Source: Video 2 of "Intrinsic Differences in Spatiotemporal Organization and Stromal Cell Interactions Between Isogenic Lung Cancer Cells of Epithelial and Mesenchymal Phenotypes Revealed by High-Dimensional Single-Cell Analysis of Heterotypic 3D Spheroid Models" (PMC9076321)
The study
The authors culture human non-small cell lung cancer cells, either sensitive or resistant to EGFR inhibitors, alone or mixed with human fibroblasts in round-bottom ultra-low attachment 96-well plates, and examine how each cell type behaves in 3D culture.

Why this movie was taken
It is the fibroblast-only member of a set of three live-imaging assays (cancer cells alone, fibroblasts alone, both together). The cells are SV80, an SV40-transformed human fibroblast line, stably expressing dsRed by lentiviral transduction and sorted for expression. Red marks the fibroblasts; no cancer cells and no drug are described. After seeding, plates are centrifuged to bring the cells together. One well is shown in a single panel, filmed on an IncuCyte with a 4x objective, with images every 2 h. The printed clock runs from day 0, 0:00 to day 1, 0:00. The printed scale bar is 800 µm and the field is 4.25 x 3.17 mm.

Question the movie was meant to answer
How does the arrangement of the fibroblasts in the well change, if at all, over the first day when they are cultured alone?

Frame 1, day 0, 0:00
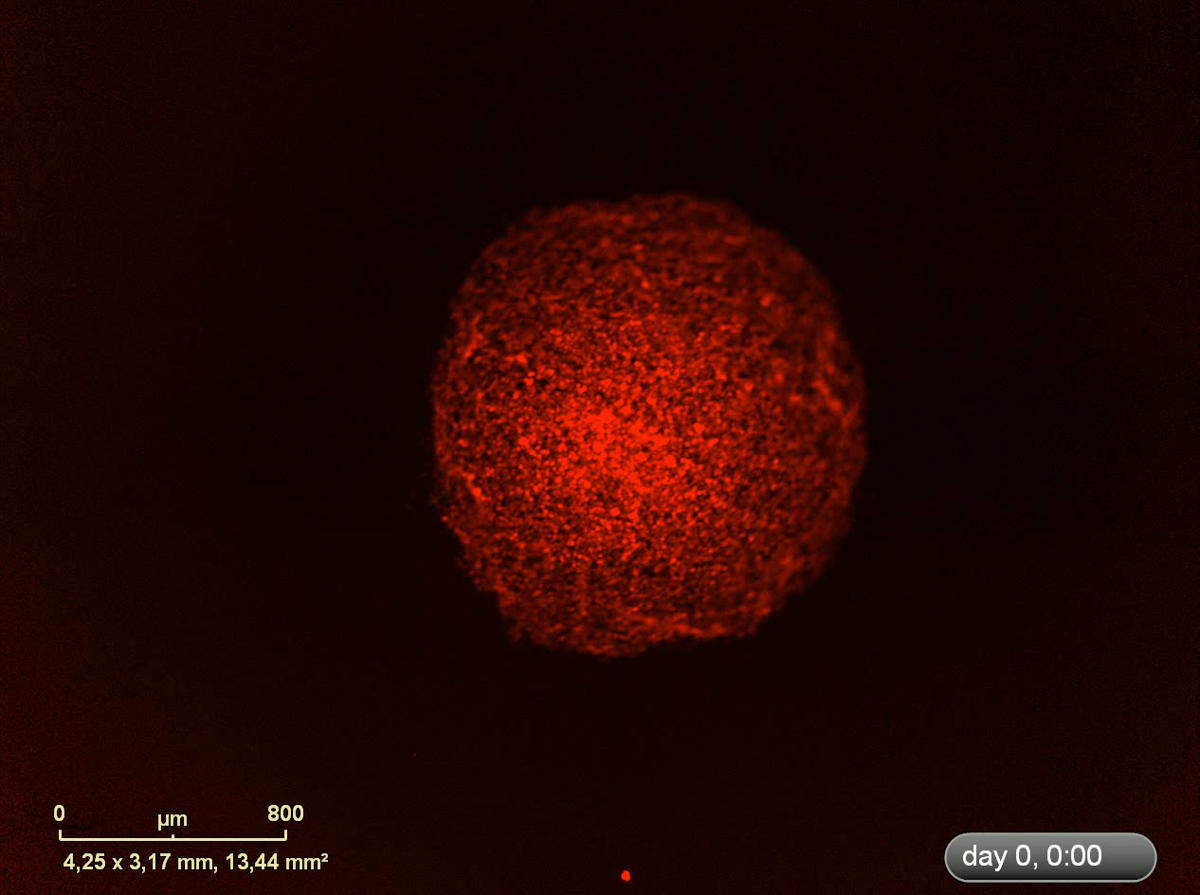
The fibroblasts begin as a loose, shallow bed of cells that gravity and centrifugation have gathered at the bottom of the round well, and they do not yet form a cohesive tissue. These are SV80 cells carrying dsRed, so the signal reports where fibroblasts lie and roughly how deeply they are stacked. The ultra-low attachment surface denies their integrins a substrate, leaving neighbouring cells and any matrix they secrete as the main things to grip. In other fibroblast cultures, cells in this situation bind through cadherins and through integrins holding fibronectin, then pull on those contacts with actomyosin, which can compact a loose sheet into a spheroid. The experiment asks whether these cells reorganise on their own, without cancer cells.

At time zero the bed is a rough disc about 1.5 to 1.6 mm across, with grainy texture, many small dark gaps and a ragged margin, all consistent with cells that touch but have not pulled tightly together. dsRed is strongest near the middle, probably because cells pile deepest at the lowest point of the curved bottom, though sharper focus there may contribute. Slightly brighter strands near the edges may be local crowding or early clustering; one frame cannot separate these. Almost no fibroblasts lie outside the disc, so nearly the whole visible population starts within reach of neighbours.

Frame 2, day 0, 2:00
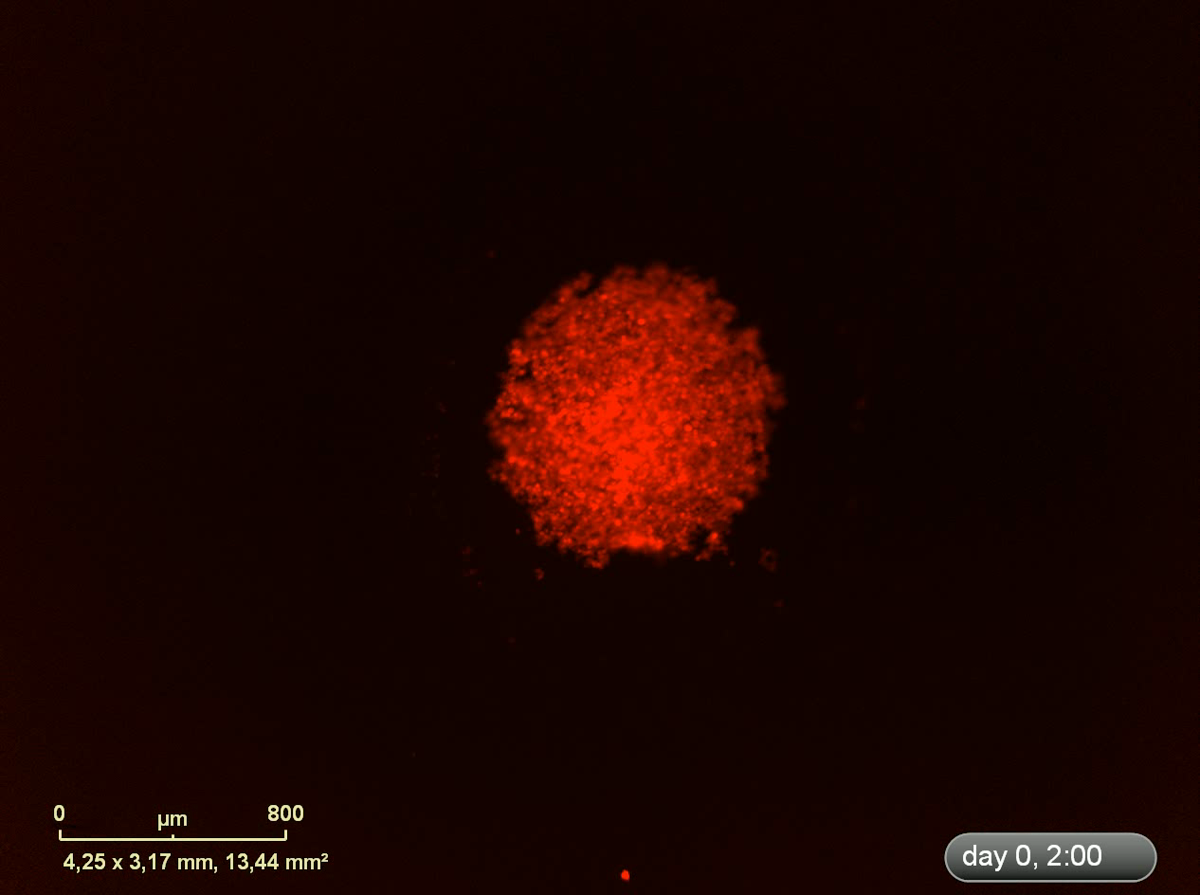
The fibroblasts have begun pulling themselves together: within two hours the bed has shrunk from about 1.5-1.6 mm to just over 1 mm across, losing more than half its projected area. The dark gaps have largely closed and dsRed is brighter over most of the disc, so cells are probably packing closer and stacking deeper. Brightness per area rises only about 1.5-fold while area falls more than twofold, so dsRed alone cannot prove that every cell is retained; scattering in a thicker layer could hide the difference, and few cells lie outside the disc. The rim moved in by roughly 250 µm, faster than a lone fibroblast would crawl (up to about 24 µm/h on fibronectin in another study [PMC5858633]), but each cell need only draw its neighbours slightly closer for the shortening to add up across the sheet. That fits actomyosin pulling through new cell-cell and matrix contacts.

Sliding down the curved bottom may help, but a few faint cells and clumps remain in the vacated ring, suggesting that cells poorly linked to the sheet do not simply roll inward. The margin is still lobed and the interior grainy, so compaction is incomplete and cohesion probably uneven.

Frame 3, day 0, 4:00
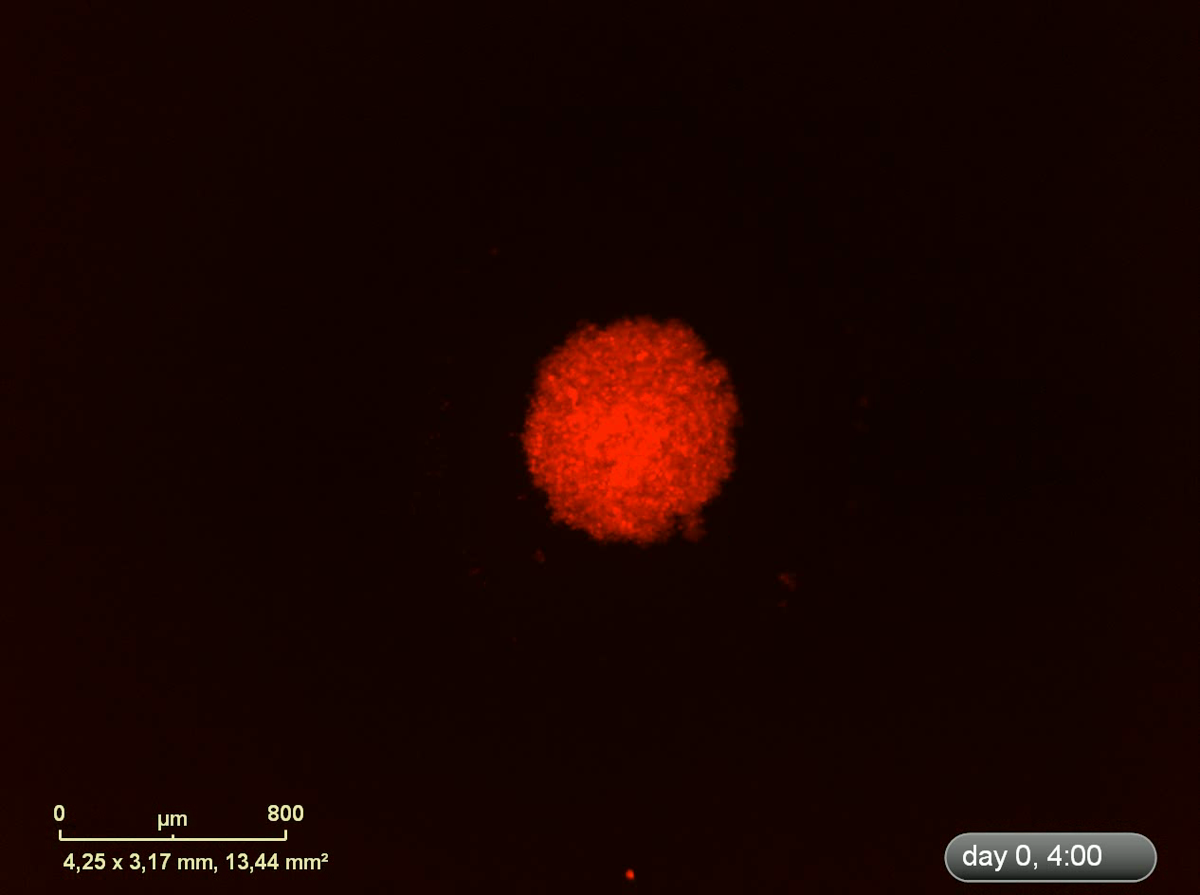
The fibroblasts keep contracting as one connected tissue, and the aggregate narrows from just over 1 mm to just under 0.8 mm, losing roughly another 40% of its projected area. The rim advances about 120 µm, against some 250 µm in the first interval. A smaller sheet explains part of that, but the proportional shortening has dropped too, to just under a quarter of the diameter after roughly a third. The contraction is therefore already decelerating, either because packed cells resist further pull or because contractility is easing; the outline cannot separate these.

dsRed strengthens toward the periphery, and the remaining gaps and notches mostly close, consistent with cells stacking into a thicker mass; near-saturated signal in the centre prevents judging depth there. The rounder, smoother margin suggests tension is now shared around the edge, probably through actomyosin linked across maturing contacts. One small clump still protrudes, apparently lagging behind its neighbours, while the scattered outlying cells are not gathered in, which again favours pulling through contacts over simple sliding.

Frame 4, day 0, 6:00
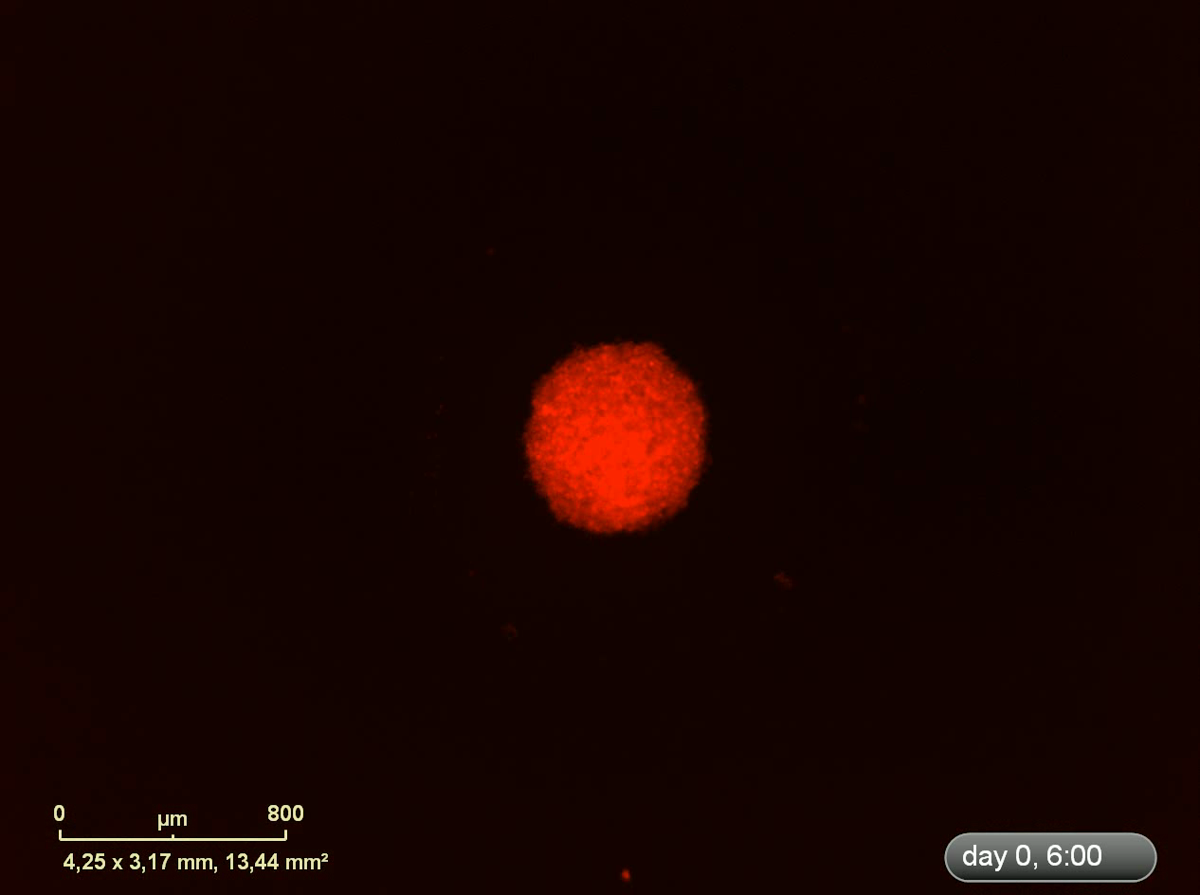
The fibroblast aggregate is still compacting, and the contraction is slowing further: its mean diameter falls from just under 0.8 mm to about 0.66 mm. That is roughly a seventh, against nearly a quarter in the previous interval, so smaller size alone does not explain the slower rim. Probably the cells are nearing close packing, and resistance to further compression increasingly balances actomyosin pull; waning contractility would look the same.

The lagging clump has gone and no comparable clump appears beside the aggregate, so its neighbours most likely drew it in. The margin is rounder and the grain less distinct, consistent with tighter packing and tension shared around the rim. The rim retracts unevenly, by about 100 µm on the clump's side and very little opposite, so the mass may also have shifted slightly on its non-adhesive surface. Most outlying cells stay put, unrecruited, which again argues against simple sliding. One small clump that lay near the rim is missing, while a brighter one now lies farther out; absorption or outward drift could explain the change.

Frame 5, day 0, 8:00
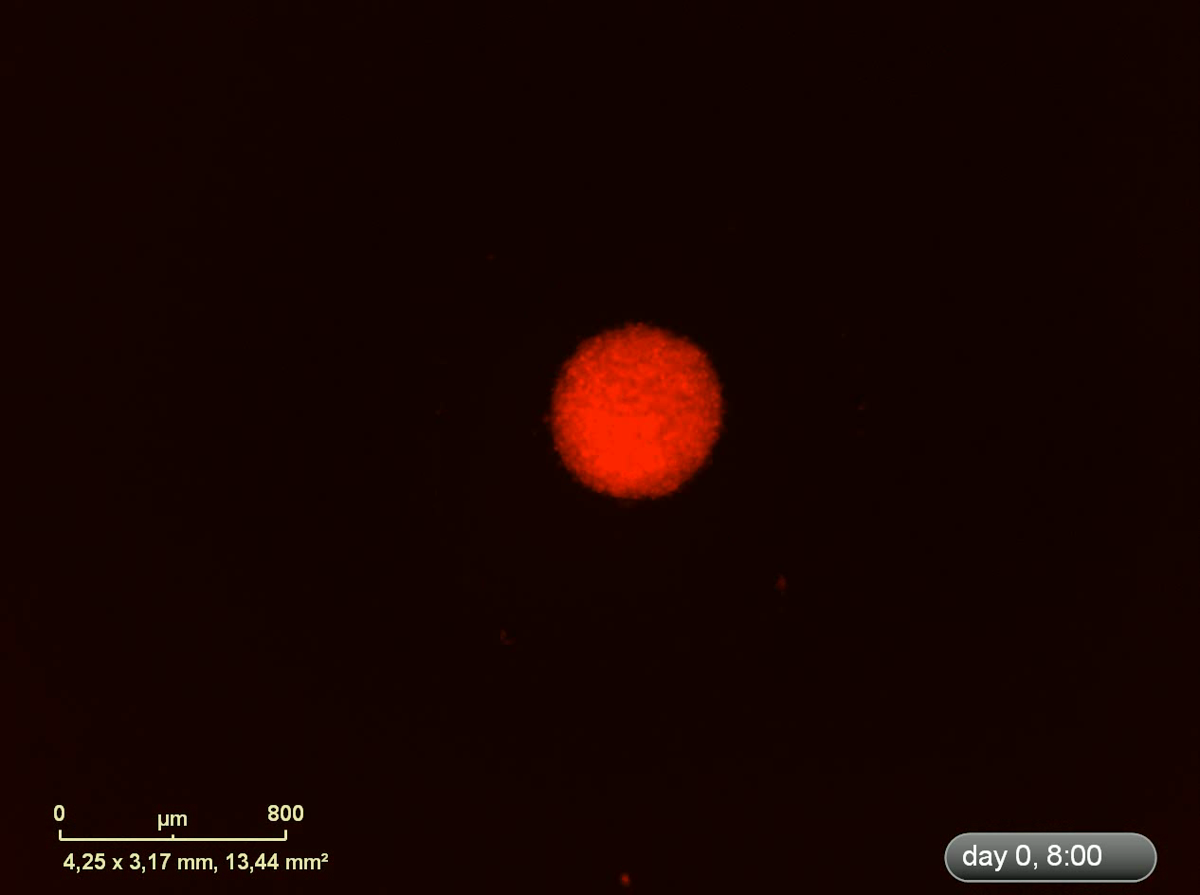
The fibroblasts now act as one cohesive, unanchored body: compaction continues weakly while the whole aggregate changes position. Mean diameter falls from about 0.66 to 0.62 mm, roughly 7% against a seventh in the previous interval, so the slowdown is clear. This fits cells nearing close packing, with their resistance to compression increasingly balancing actomyosin pull, though fading contractility remains possible.

The aggregate's centre moves about 130 µm relative to the outlying cells, which barely shift, so stage drift cannot explain it. Both its leading and trailing edges move the same way, supporting the earlier suspicion of a shift. Weak grip on the ultra-low attachment surface probably lets it slide or roll, driven by uneven contraction or plate handling; a two-hour gap cannot tell these apart.

Its rounder, smoother outline after the move suggests strong cohesion. dsRed is brightest toward the trailing side, perhaps reflecting greater thickness there, but tilt or focus could contribute.

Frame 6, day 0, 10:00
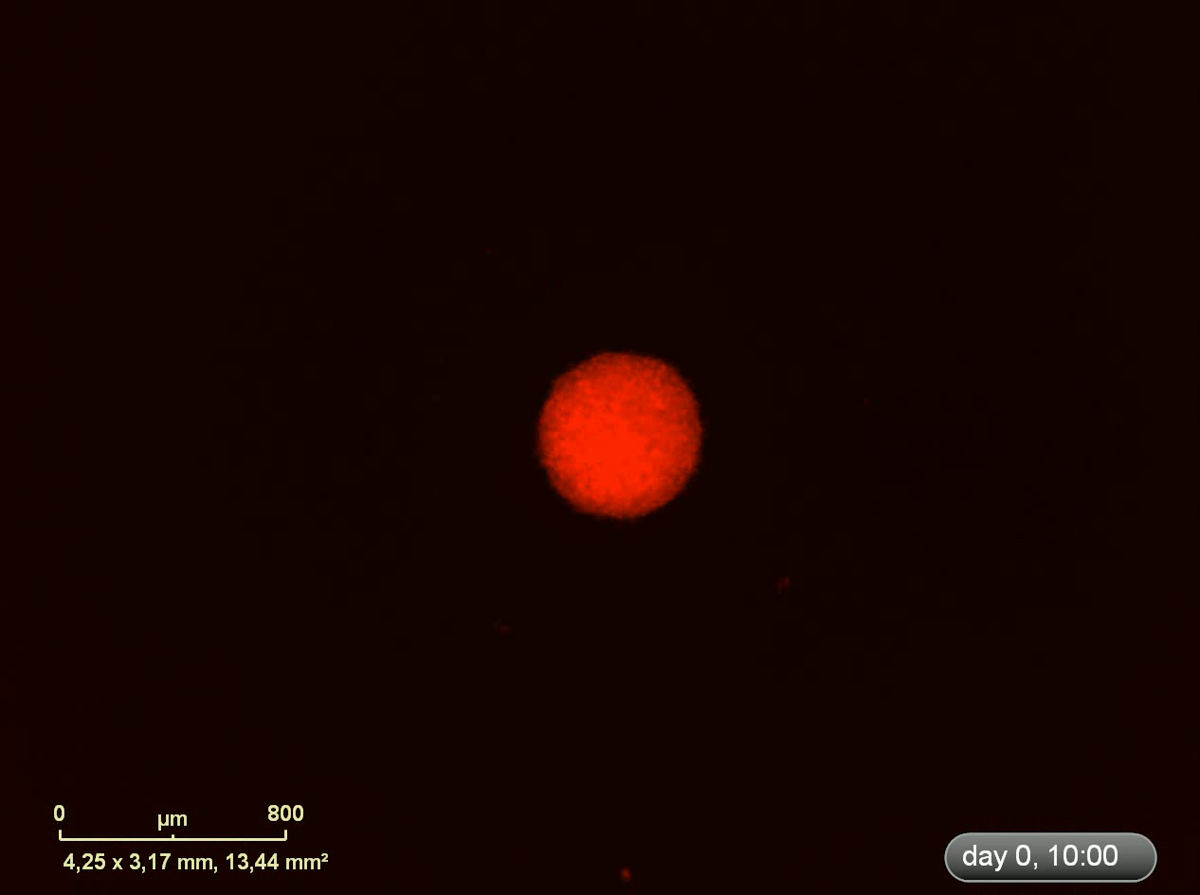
The fibroblast aggregate is close to its compacted size and now mostly shifts as a unit. Mean diameter falls only from about 0.61 to 0.58 mm, roughly 4% against 7% before, so compaction continues but is still fading. Actomyosin pull is probably nearly matched by the resistance of crowded cells.

The whole mass moves about 100 µm, this time back toward the side that trailed in the previous interval, while the outlying cells shift far less. That reversal argues against sustained directed migration and fits an unanchored body rocking or settling on the curved, non-adhesive bottom, though uneven contraction could add to it. The shape stays nearly round throughout, as expected of firmly linked cells.

dsRed is more evenly strong across the aggregate, yet its brightest zone moves less than the outline does. The asymmetry is therefore less likely to be a fixed thickening on one side; tilt, rolling or focus could explain it. The outlying cells remain unrecruited.

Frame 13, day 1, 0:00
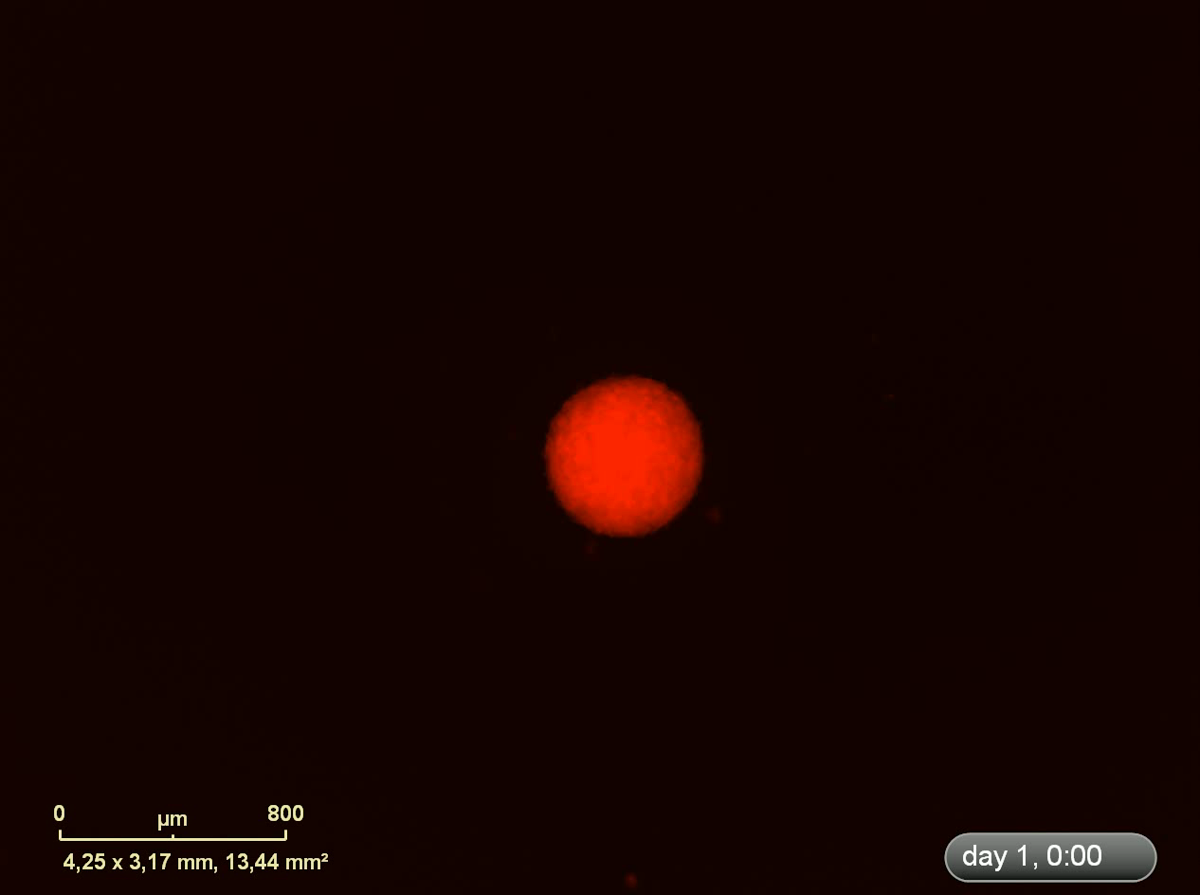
The fibroblasts have settled into a compact, stable spheroid. Mean diameter falls only from about 0.58 to 0.56 mm, most of it by 14:00, and then stays within about 1% from 16:00 onward. Across the day the excess over this final size halved roughly every two hours, as expected if a pull relaxes smoothly against mounting resistance from crowded cells and matrix, without a sudden switch. Any proliferation is not enough to enlarge the outline, though growth could be offset by compaction or cell loss. dsRed is now strongest centrally and fades evenly toward a smooth rim, as expected of a rounded mass thickest in its middle. The spheroid still wanders by some 10-50 µm per two hours, so it remains unanchored.

Two outlying clumps stay about 450-550 µm from the rim until 22:00, then two lie within about 100 µm of it at day 1, 0:00. If they are the same, each travelled roughly 400 µm in two hours, far faster than fibroblasts usually crawl, so they probably slid or were swept down the well. This came long after the collapse and cannot explain it.

Fibroblasts alone therefore self-assemble into one spheroid, doing most of the work in the first six to eight hours.

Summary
SV80 fibroblasts denied a surface to grip turned a loose, centrifuged bed into one compact body. At 0:00 they formed a ragged, gap-filled disc about 1.6 mm across. By 2:00 it was just over 1 mm, by 4:00 just under 0.8 mm and by 6:00 about 0.66 mm, so about 90% of the day's narrowing was over. As the gaps closed, dsRed strengthened across the bed, consistent with cells stacking deeper, though its brightness does not count cells. The coordinated retraction, smoothing margin and apparent capture of a lagging clump suggest that cells pull on one another, probably through cadherins, integrin-bound matrix and actomyosin, though none was imaged; in other fibroblasts, delayed recovery of N-cadherin goes with delayed compaction [PMC7787963]. Contraction slowed from the start: the excess over the final diameter halved roughly every two hours, plausibly as crowding resisted further pull, giving 0.62 mm at 8:00 and 0.58 mm at 10:00. Between 6:00 and 10:00 the aggregate shifted back and forth while staying nearly round, as a cohesive, unanchored body would. From 16:00 to day 1, 0:00 it was a smooth spheroid holding about 0.56 mm.

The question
The fibroblasts' arrangement changes strongly: alone, they gather from a loose disc into one compact, nearly round spheroid, reducing their projected area seven- to eightfold. The frames from 0:00 to 6:00 show the collapse, 8:00 to 14:00 the fading tail, and 16:00 to day 1, 0:00 the plateau. The movie answers the question clearly for this well. It does not show replicates, height or mechanism. Saturated dsRed hides the interior. Sliding down the curved bottom may have helped, but in a companion well showing only GFP, apparently the cancer cells alone, the bed narrowed by only about a tenth in six hours and was still lobed and about 0.95 mm across at 24 h. A curved well by itself therefore need not collapse a bed this fast.

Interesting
1. Two outlying clumps stayed about 450-550 µm from the rim until 22:00, then two lay within about 100 µm at day 1, 0:00. If they are the same, they moved about 200 µm/h together, against up to about 24 µm/h for fibroblasts crawling on fibronectin [PMC5858633]. Sliding or a disturbance is likelier than crawling. In the GFP-only well one clump also seems to have jumped inward in that interval. Identity is likely, cause uncertain. Frequent imaging with inert beads would separate active movement from drift.

2. The spheroid does not enlarge between 16:00 and day 1, 0:00, although the cells are SV40-transformed. Division may be suppressed, or offset by compaction or death. The plateau is clear, its cause open. EdU labelling, death dyes and dissociated-cell counts would test this.

3. If volume were conserved and the final body spherical, the initial bed would average about 45 µm thick, a few cell layers. This is a rough estimate. The final centre, about 280 µm deep, might then be hypoxic, as hypoxia reporters show in some mesenchymal stem cell spheroids in low-attachment plates [PMC7892969]. Confocal or light-sheet imaging and pimonidazole staining would test both.

